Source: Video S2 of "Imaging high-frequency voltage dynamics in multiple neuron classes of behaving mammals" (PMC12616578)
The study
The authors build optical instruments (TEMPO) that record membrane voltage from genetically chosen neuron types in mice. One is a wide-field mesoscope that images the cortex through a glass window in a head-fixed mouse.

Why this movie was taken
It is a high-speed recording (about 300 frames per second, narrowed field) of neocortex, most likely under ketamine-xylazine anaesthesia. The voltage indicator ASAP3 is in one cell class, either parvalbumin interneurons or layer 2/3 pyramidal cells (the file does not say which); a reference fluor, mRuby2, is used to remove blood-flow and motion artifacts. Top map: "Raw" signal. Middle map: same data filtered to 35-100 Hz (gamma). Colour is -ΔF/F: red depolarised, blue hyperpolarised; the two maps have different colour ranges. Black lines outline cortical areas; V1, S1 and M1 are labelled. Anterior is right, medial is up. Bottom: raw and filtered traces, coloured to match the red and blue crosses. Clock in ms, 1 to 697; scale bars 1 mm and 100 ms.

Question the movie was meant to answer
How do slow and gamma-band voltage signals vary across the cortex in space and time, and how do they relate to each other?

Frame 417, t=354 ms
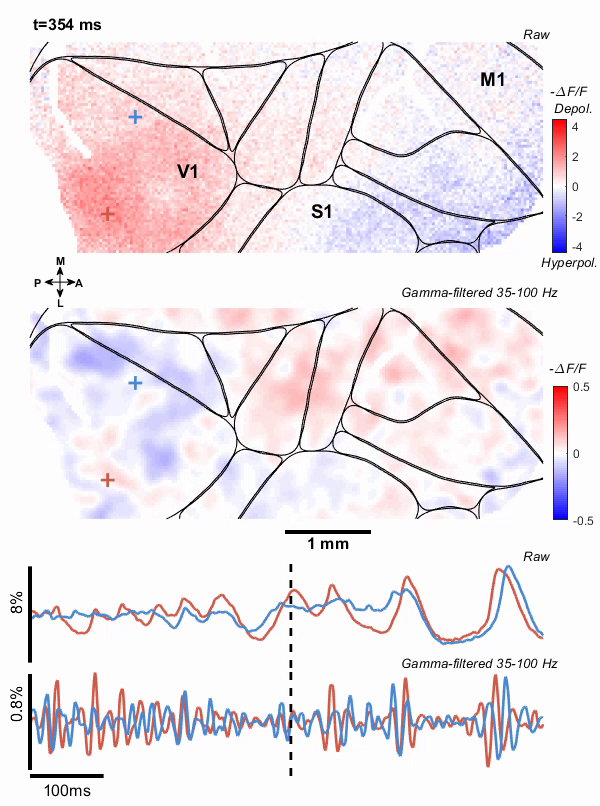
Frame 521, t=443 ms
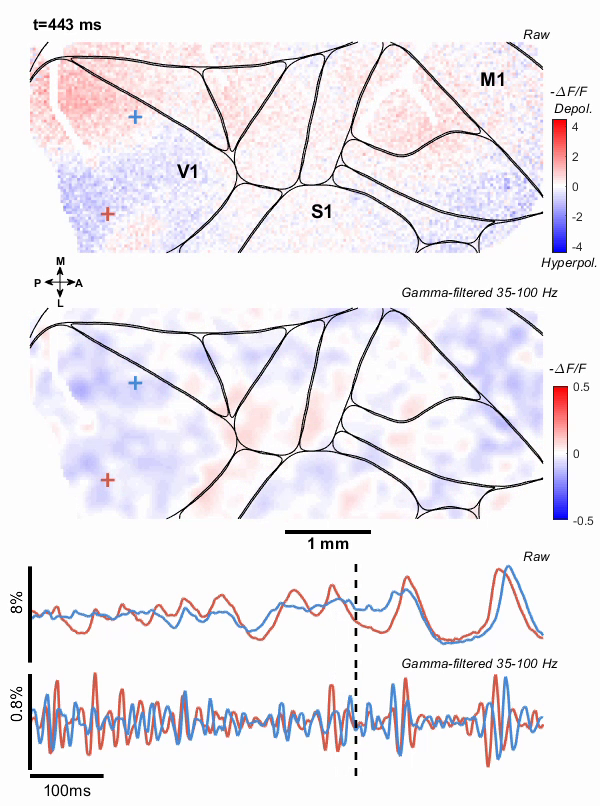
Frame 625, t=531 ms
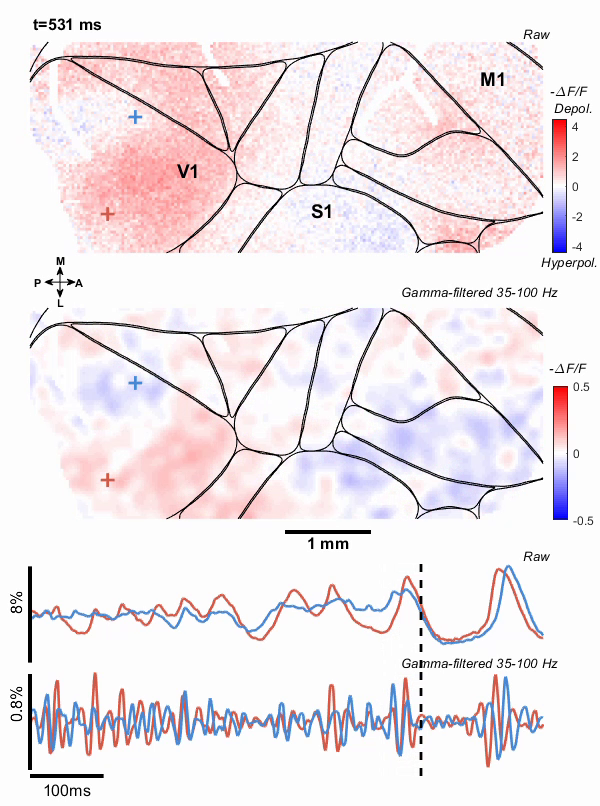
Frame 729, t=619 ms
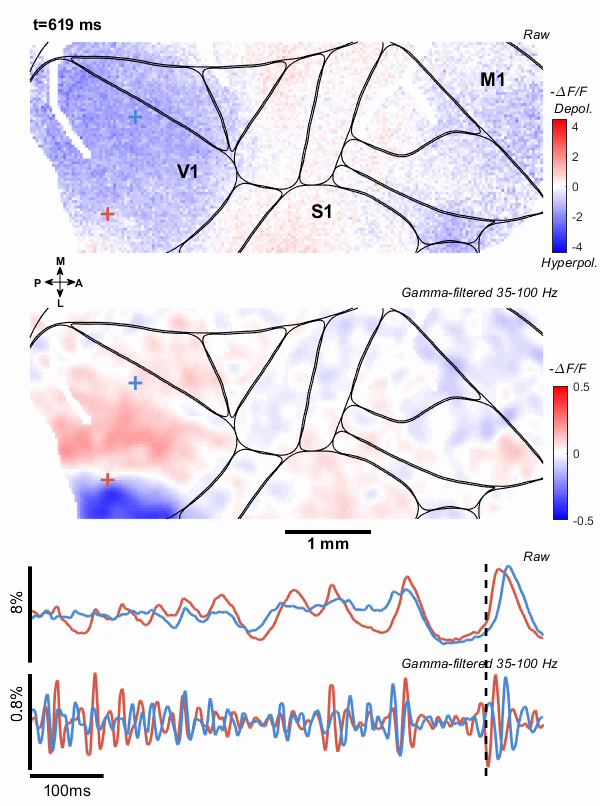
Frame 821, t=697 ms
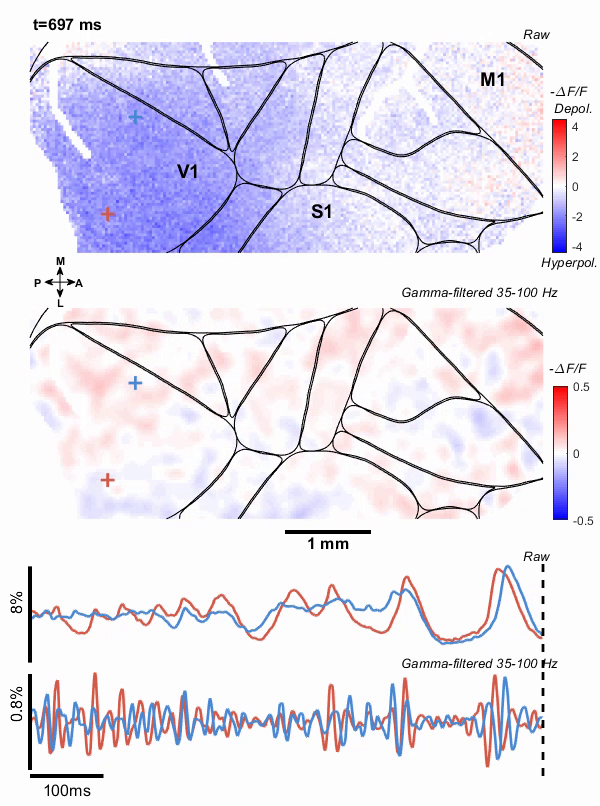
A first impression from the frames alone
The largest wave may have a second, anteromedial focus, so it is not a simple lateral-to-medial sweep. Seen: at 636 ms lateral V1 is strongly depolarised and the areas along V1's anteromedial border are already mildly depolarised, while medial V1 between them is still near baseline. At 657 ms all are depolarised, and at 677 ms the medial border areas are the last to repolarise. Inference: higher visual or medial areas may be activated over a separate route, such as lateral V1 projections that skip medial V1 or their own thalamic input, with two fronts meeting in medial V1. This qualifies the single-front reading and the 0.09 m/s speed in the notes.

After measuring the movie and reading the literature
Second, earlier source beyond V1's medial border
In the largest slow voltage wave of this movie, areas beyond the medial edge of primary visual cortex begin a weaker depolarisation of their own before the main wave reaches them, so the timing order reverses near that edge; this exact pattern was seen in one of four large waves.

Limits first. The full pattern is in 1 of 4 large waves, in one movie of one mouse. Latency maps over many waves, a retinotopic map and the reference channel are needed and cannot be obtained from this file. Route and mechanism are untested.

The movie is probably not anaesthetised. The paper assigns Video S2 to anaesthetised waves, which fits MMC2, and Video S3 to awake mice after drifting gratings. The vessel mask matches Figure 5M, a PV-Cre mouse. The final wave is thus most likely a stimulus-offset 3-7 Hz wave in PV interneurons.

Within V1 there is a clear front, lateral to medial, at 84-93 mm/s, in line with the paper's 108 ± 16. Beyond V1's medial border the order reverses: half-rise is 624 ms in lateral V1, 638 in medial V1, then 636 in PM, 631 in AM and 624 at a small focus anterior to AM. The latest tissue forms a ridge near the oblique V1/PM border. The focus is a local maximum after baseline subtraction, 0.44% against at most 0.15% before 600 ms.

The first reader's evidence is weaker than it looked. Much of the early red is baseline. Visual areas share a slow early ramp, so low thresholds show little reversal. Peak time and repolarisation run smoothly lateral to medial, so "last to repolarise" is what a single sweep predicts. The reversal is 4-6 ms, one to two camera frames.

Can one front explain it? A delayed V1-border trace fits PM and AM poorly; an added anteromedial component helps, though at two sites a trace shifted earlier fits better than the mix. A simulated single front plus a standing anteromedial ramp reverses in only 4 of 14 columns, against 14 observed, and that ramp is already a second source. Scatter does not explain the focus. I favour two sources in this wave (about 65%). A collision of two travelling fronts is not shown. The V1 speed stands; it should not be extended past the medial border.

In the other three large waves AM leads the latest V1 site twice, but there mid V1 is last, not the border, and no focus appears; the third is close to a plain sweep, as is Figure 5M event 2.

The paper measures wave direction in V1 only and does not report this; Figures 4, 5, 7, S6 and S7 do not show it. The nearest result is association-led 3-6 Hz waves (PMC9376099); homotopic foci in seizures (PMC5550430) are the nearest for a second focus. This is a modest new case of a known kind.

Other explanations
Single sweep plus shared slow ramp and baseline offset: about 28%. For: ramp and offset are real; peaks and repolarisation are smooth; the 388-420 ms wave is close to a plain sweep. Tested by simulation: an 85 mm/s front plus a standing anteromedial ramp gives no reversal in 10 of 14 columns and 3.1-4.2 ms in the 4 most anterior, against 3.8-6.4 ms in all 14 observed. So it accounts for the anterior columns only, and its ramp is itself an early medial component. Other front speeds or ramp shapes in this null were not tried.
Scattered light from lateral V1: <5% for the focus. It lies about 2.4 mm away with lower signal between, and adding the lateral-V1 trace leaves rms 0.179 against 0.041. Scatter may contribute in PM.
Two fronts colliding in mirror order set by retinotopy: about 15%, nested within the two-source account. For: ridge close to the V1/PM border. Against: border ridge in 1 of 4 waves, no retinotopic map, no reversal in peak time.
Display, motion or unmixing artefact: about 5%. The focus is far below saturation and away from the masked vessels; the reference channel is not in the movie, so unmixing cannot be checked.

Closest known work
Nearest: PMC9376099 (passages read): awake mouse ECoG; visual stimuli evoke 3-6 Hz waves that start in association cortex and flow caudally to V1. Same band and an association-cortex lead; differs in electrodes and in having no V1 lateral-to-medial front meeting it. Left as new: single-wave voltage imaging in which a V1 front and an earlier anteromedial depolarisation overlap near the V1/PM border, in one wave.
PMC12894671 (passages read): voltage imaging; 5-Hz bouts co-occur in V1 and retrosplenial cortex about 18 ms apart, RSC following. Here RSP half-rise precedes medial V1 although its peak follows.
PMC5550430 (passages read): V1 seizures and interictal events start as near-synchronous foci in V1 and retinotopically matched higher areas; 6-11 Hz seizure oscillations follow this map. Same idea of secondary foci; epileptic, calcium imaging.
PMC4751260 (passages read): V1 microstimulation with dye imaging gives separate extrastriate latency minima, two medial-anteromedial. Same signature; electrically evoked.
PMC5218535 (passages read): retinotopic maps of AM, PM and retrosplenial cortex; no waves.
PMC10015011 (abstract only): complex local voltage waves in awake mice.

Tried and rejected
Absolute colour (zero-crossing) as evidence: rejected, baselines differ by 1.4%. Late medial repolarisation as evidence of a second source: rejected, it is smooth lateral to medial. Lateral-V1 scatter as cause of the focus: rejected. Time to +1% as a front marker: rejected, dominated by the shared ramp. Delay fits with a linear ramp, a ramp from anterior RSP, or no ramp: each gave a reversal, 3-7 ms except 2-3 ms at x=150 with the RSP ramp; supportive but dependent on the ramp. A fixed anteromedial focus across waves: rejected, 1 of 4. MMC1 and MMC2 as replicates or controls: rejected, different state and rhythm.

